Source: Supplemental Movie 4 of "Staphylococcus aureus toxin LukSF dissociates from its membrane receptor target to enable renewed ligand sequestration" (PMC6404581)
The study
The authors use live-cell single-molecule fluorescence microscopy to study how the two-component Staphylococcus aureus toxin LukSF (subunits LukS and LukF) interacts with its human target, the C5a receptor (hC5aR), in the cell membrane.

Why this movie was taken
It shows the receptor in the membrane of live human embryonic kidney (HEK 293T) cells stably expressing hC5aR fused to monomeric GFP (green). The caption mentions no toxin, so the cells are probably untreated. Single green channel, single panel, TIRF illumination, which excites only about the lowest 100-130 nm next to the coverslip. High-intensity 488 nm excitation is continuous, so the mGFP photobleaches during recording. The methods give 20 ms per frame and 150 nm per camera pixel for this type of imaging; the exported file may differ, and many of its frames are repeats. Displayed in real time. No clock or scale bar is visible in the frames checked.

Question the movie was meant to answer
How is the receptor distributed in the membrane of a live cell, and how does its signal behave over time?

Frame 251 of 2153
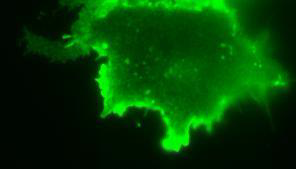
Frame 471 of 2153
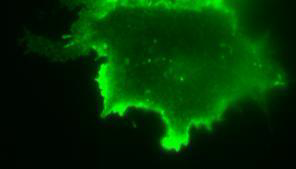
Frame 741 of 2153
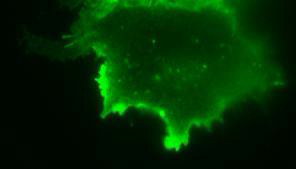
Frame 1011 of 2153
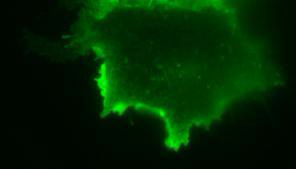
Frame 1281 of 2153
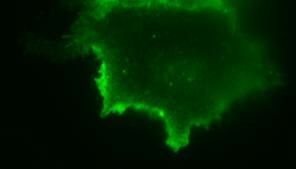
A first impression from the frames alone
A bleach-resistant central compartment that could be a receptor store. The patch emerges as surroundings fade, and after about frame 1413 it barely dims while nearby membrane loses about a quarter of its signal, so its excess over background grows. Unmasking alone cannot raise the excess. Carriers both arrive at and leave its edge. It may be Golgi or a pericentrosomal recycling compartment holding receptor shielded from the evanescent field and being refilled. Alternatives are slow approach of membrane to the glass, steady autofluorescence, or scattered light from thick cell body. If real, a sizeable share of hC5aR in this line is not at the surface, which matters for receptor counts and for toxin uptake.

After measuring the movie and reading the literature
Slow-fading patch near nucleus, probably internal receptor
In one cell carrying a fluorescent immune receptor, a soft patch about 5 micrometres wide fades more slowly than its surroundings late in the movie; an ordinary internal pool of receptor is the likeliest cause, but no test available here identifies it.

The decisive tests are missing. No organelle marker, no cell lacking mGFP and no height map accompany this movie, so the patch cannot be identified as a receptor store. The two internal checks on refilling came out against it.

What is seen is one patch in one cell. A soft region about 5 um wide sits in the central footprint from the first frames and keeps its place. It does not emerge by unmasking: its excess over the surrounding ring first halves by frame ~1280. Later it fades more slowly. From frame 1413 it loses about 2% against 19% for the ring, or about 7% against 16% with another measure. None of 84 control discs elsewhere in the cell held its light as well.

The reported late rise is weaker. The excess climbs 2.5 to 5 grey levels, but at least 3 of 84 control discs climb as much, compression blocks have similar size, and the patch's own brightness still falls by about 4 levels. Carriers give no support: of 314 tracks, one enters and two leave, no more than around arbitrary centres. Bright dots are concentrated in the patch, about fivefold late.

The cause is inferred. Movie 5 is the same cell in the toxin channel, so it was probably pre-incubated with labelled LukS, contrary to the brief. Toxin was slightly higher at the patch at first and equal afterwards; with sparse, pre-bleached dye this neither proves nor excludes surface membrane closer to the glass. Figure 3A seems to show this cell mirrored; if its brightfield is in register, the patch lies beside the nucleus in granular cytoplasm, where Golgi and recycling endosomes usually sit. Thick margins glow as haze, so light reaches beyond a strict evanescent layer, yet that haze bleaches fastest, unlike the patch.

I favour an ordinary perinuclear pool of tagged receptor (0.55). Autofluorescence (0.2) fits the high constant floor of the decay about as well, and membrane height (0.15) remains open. Net refilling is unlikely on present evidence (0.12). Movie 1, a different cell, shows no comparable patch, so nothing can be said about the cell line.

The parts of the paper I examined do not mention it. The nearest paper I opened found about 20% of C5aR inside transfected RBL cells, with no return of labelled C5aR to the surface. What is left as new is the slow late fading of one patch. The modest caution is that some green dots near the nucleus in this cell may be internal.

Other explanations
1. Steady autofluorescence of juxtanuclear cytoplasm added to bleaching mGFP (0.2). For: high constant floor, weak late dimming, control-like size of the rise. Against: about half the excess bleached early; constant light alone cannot raise excess, but the rise is itself not specific. Untestable without mGFP-free cells.
2. Basal membrane nearer the glass, or slow focus/cell settling (0.15). For: smooth patch; slight early toxin excess and 1.36-fold foci density. Against: toxin intensity equal after frame 40; fixed rounded outline beside the nucleus. No height measurement.
3. Scattered light or thick cell body alone (0.05). For: hazy right margin, so illumination is not purely evanescent. Against: that haze bleaches fastest (-37%).
4. Display or compression (0.05 for the patch; a real contributor to the small rise). For: visible blocks, 8-bit compressed file of unknown gain. Against: same place in every window.
5. Toxin-driven uptake is a possible origin of an internal pool, not a separate signal: the cell was probably treated with mS*, since Movie 5 is the same cell and methods record green before red. No clear matching red store, but red had been pre-bleached by 488 light.

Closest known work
Nearest, opened: PMC2697321. In transfected RBL cells ~20% of C5aR is intracellular (C5L2 >60%); GFP-tagged receptors imaged in CHO; C5aR is lost steadily from the surface without ligand and labelled C5aR does not reappear. Same: an internal minority pool of C5aR. Differs: no TIRF, bleaching time course or HEK perinuclear patch; it speaks against fast recycling. What is left as new: only the slower late fading of one perinuclear patch in one HEK cell.
PMC5308273 (opened): LukS-PV/LukF-PV and HlgC/HlgB enter neutrophils with C5aR and reach lysosomes and trans-Golgi network. Differs: fixed neutrophils, toxin-driven.
PMC12284258 (opened): hypoxia raises intracellular C5aR1, no specific organelle. Differs: stressed tumour cells.
PMC11647504 (opened): Norbin limits C5aR1 recycling in mouse neutrophils. Differs: no imaged store.
Not opened, abstract only: PMC9168726 (alpha2A-adrenergic receptor export); PMC9599219 (review of GPCRs in intracellular compartments).

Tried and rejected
Directed carrier traffic: 1 in, 2 out of 314 tracks, not above five control centres. Rise of excess as a patch-specific sign: at least 3 of 84 far discs match it. Toxin enrichment at the patch: no clear difference in intensity; the 1.36 foci ratio counts the same foci repeatedly and is not a valid test. Mirror relation between exported Movies 4 and 5: they align directly. Focus texture as driver: no match by eye. Share of all receptor in the store: not measurable here. A check returned no output and is not used.

